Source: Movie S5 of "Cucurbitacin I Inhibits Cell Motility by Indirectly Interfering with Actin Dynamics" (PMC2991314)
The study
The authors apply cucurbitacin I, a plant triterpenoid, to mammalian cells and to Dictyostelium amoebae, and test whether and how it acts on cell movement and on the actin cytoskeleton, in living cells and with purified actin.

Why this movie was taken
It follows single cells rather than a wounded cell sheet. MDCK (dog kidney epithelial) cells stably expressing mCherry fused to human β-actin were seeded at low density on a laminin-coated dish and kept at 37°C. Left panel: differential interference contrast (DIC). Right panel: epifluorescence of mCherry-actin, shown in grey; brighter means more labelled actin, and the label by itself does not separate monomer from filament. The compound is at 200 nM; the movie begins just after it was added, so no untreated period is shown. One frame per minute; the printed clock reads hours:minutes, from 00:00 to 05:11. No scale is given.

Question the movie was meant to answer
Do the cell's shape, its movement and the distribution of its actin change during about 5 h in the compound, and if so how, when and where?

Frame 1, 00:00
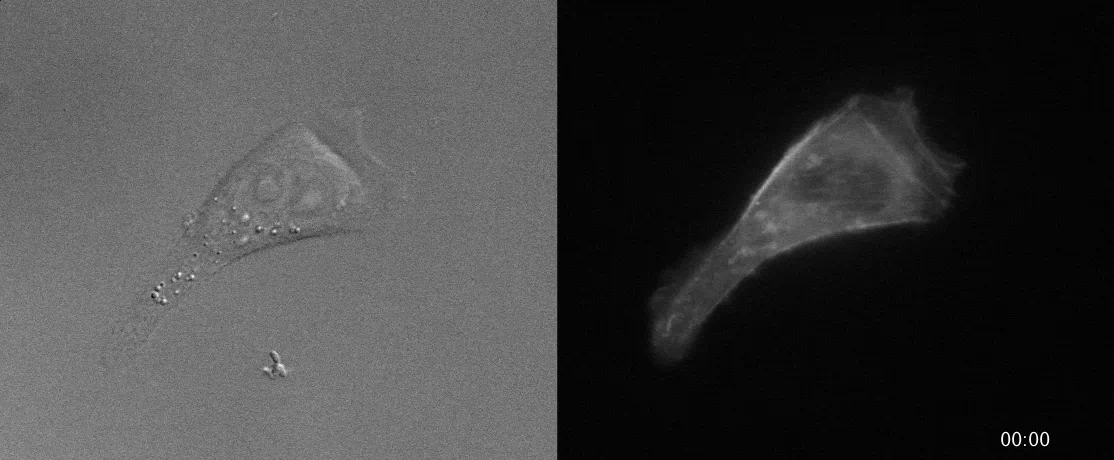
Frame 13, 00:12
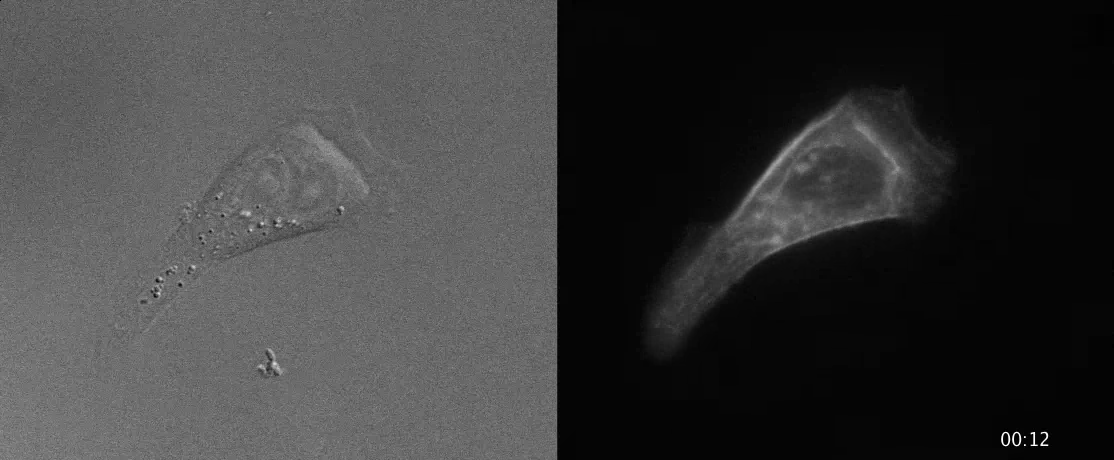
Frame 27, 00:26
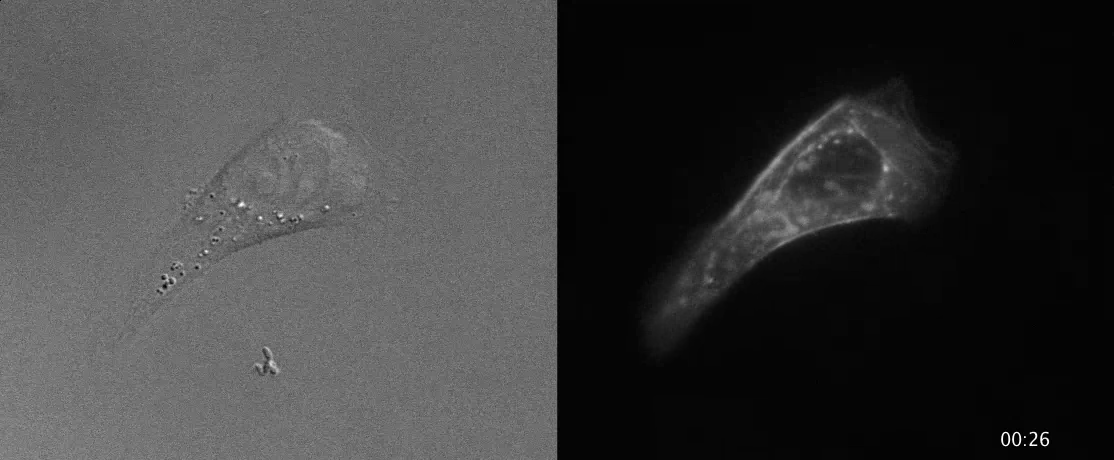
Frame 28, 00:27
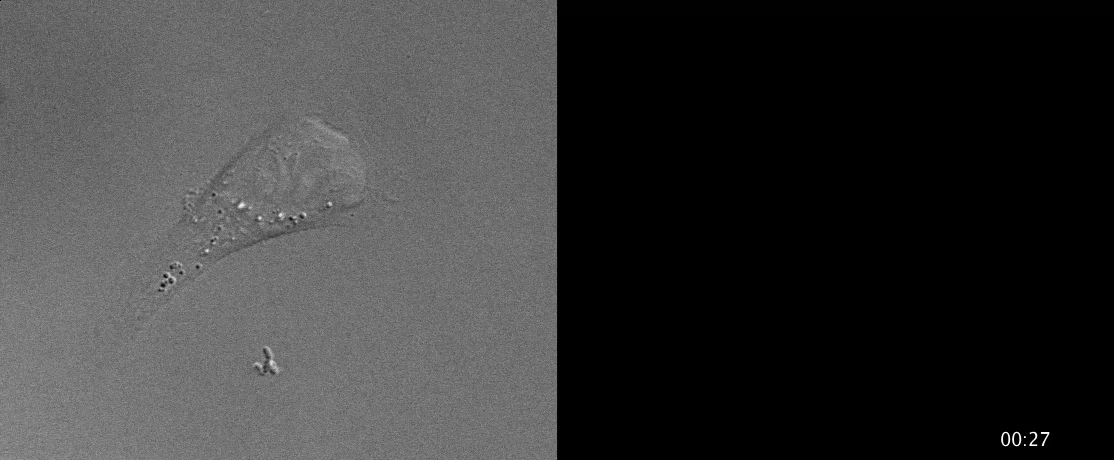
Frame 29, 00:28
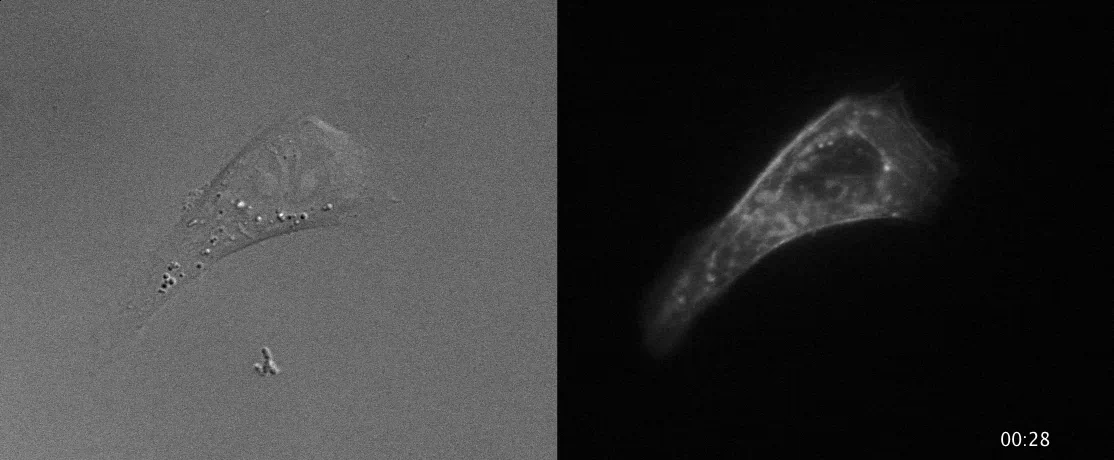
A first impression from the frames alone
The first foci form as a beaded row along the nuclear rim, not at the leading edge. At 00:26 to 00:28 the clearest foci are a row of dots following the curved edge of the nuclear zone, plus one on the transverse arc. The front margin, where actin normally turns over fastest, is still a smooth haze with faint ribs. If the compound simply jammed the fastest-cycling actin, foci would be expected first at the lamellipodium. A beaded row suggests that a thin perinuclear bundle breaks into beads, or that foci start at spaced structures such as nuclear-envelope linkages or vesicles beside the nuclei.

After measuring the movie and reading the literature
First actin dots flank the nuclei, not the front
In the one isolated dog kidney cell filmed here with cucurbitacin I, the first three lasting actin dots appear after about 21 minutes at the border of the nuclear area, 1 to 4 minutes before a tail dot and well before the outer front edge; no second cell has been shown to follow this order.

The tests that would turn this into a rule - many single cells, z-stacks, envelope and bundle markers - cannot be run on these files, and the one other actin movie does not clearly repeat it. The claim therefore covers one cell.

When cucurbitacin I reaches this MDCK cell, its actin at first forms a smooth haze, two flank cables and a transverse arc behind the front. The first reader saw the first dots line the nuclear zone while the front stayed smooth. The pixels agree. A spot detector that rejects lines finds nothing at frames 18-20 and three lasting spots at frames 22-25, all within 10 px of the nuclear-zone border, where 0.4 would be expected by area. Two belong to the flank row; the third sits where the arc meets the border. The arc spot is dimly traceable from about frame 9, so the row is among the first foci, not alone first. A tail dot follows at frame 23 or 26, depending on normalisation; front-corner dots at 25 to 52; the outer front margin carries foci by about frames 50-68. Brief front hits at frames 18-19 precede the rim dots but do not last. The rim bias has gone by about frame 36.

Edge sharpness is steady and nothing is saturated. Contrast is a fair worry: the absolute threshold misses half or more of implanted front spots. The local-contrast threshold finds 85-100% of them, fewer at the rim itself, and still puts the rim first, though by only 1-2 min over the tail. Foci out of the focal plane cannot be excluded.

Seen: the arc focus grows on an existing bundle, and row and arc later form one outline around the nuclear zone. Inferred: bundles lying against the nuclei coarsen into beads. No cable is resolved under the row beforehand. Envelope anchors are untested, and granules near the nuclei in DIC cannot be matched because the panels register poorly. A late front does not refute jamming of fast-cycling actin.

Evidence against a general rule: in Movie S1 at least one cell shows a beaded nuclear ring about two hours after addition, but others show early speckles at wound edges and borders, and Fig 6B shows B16-F1 dots in processes.

The paper says aggregates form throughout the cytoplasm and gives no order; Fig 6A at 1 h is too late. The nearest paper opened, on cucurbitacin B in melanoma, says aggregates initiate at the periphery. What is left as new is the order of three foci in one cell: real, modest, not a mechanism.

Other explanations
1. Visibility (about 20%): one epifluorescence plane; dots at the dark nuclear border stand out, those in thick cytoplasm may be hidden. For: absolute threshold is biased to the rim; the arc spot and grain exist earlier. Against: the local-contrast threshold, which if anything is less sensitive at the rim, keeps the rim ahead, by 1-2 min over the tail and longer over lasting front foci. Out-of-plane foci cannot be tested: no z-stack.
2. Chance order within a general onset (about 20%): three spots, one cell, tail 1-4 min behind, S1 mixed. Cannot be excluded.
3. Vesicles or granules as seeds (about 5%): small granules appear in DIC near the upper flank of the nuclei at frames 20-30, but the best channel shift varies between windows and the local correlation (0.16) is no larger than its negative extreme (-0.17). Unresolved.
4. Nuclear-envelope nucleation (LINC, emerin, INF2; about 5%): location is compatible; no marker or perturbation here.
5. Focus or splice artefact: rejected; sharpness steady, spots persist and move smoothly.

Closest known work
Nearest: PMC3972149 (opened, passages and discussion): cucurbitacin B in melanoma cells; says VASP first accumulates at the cell periphery 'where actin aggregates initiated'. Same kind of drug-induced aggregation, opposite starting place; different compound and cell line, fixed cells.
PMC2991314 (opened, source): same compound and cells; aggregates throughout the cytoplasm, no early order given.
PMC3048206 (opened passages): cucurbitacin IIa, EGFP-actin NIH 3T3, 5-min time-lapse; actin constricts and clusters at different sites; no nuclear-rim order in the passages read.
PMC5452965 (opened passages): cucurbitacins B, E, I in HeLa/U2OS; granules dispersed through the cytoplasm, later gathering.
PMC12868199 (abstract only): perinuclear actin rim through INF2/calcium. PMC5974301 (abstract only): perinuclear actin cap.
Left as new: only the minute-scale order and place of the first three foci in one MDCK cell.

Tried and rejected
Focus jump or splice at frames 20-22 (sharpness steady). Saturation (none before frame 51). Detection bias as the sole cause (implants; the absolute threshold is biased, the relative one is not). DIC granules as seeds: inconclusive. First Hessian script failed, replaced. Backward tracks of dim dots are unreliable before about frame 20 and can hop (row3 and flankTop share one track); no earlier onset is claimed from them except for the arc spot.

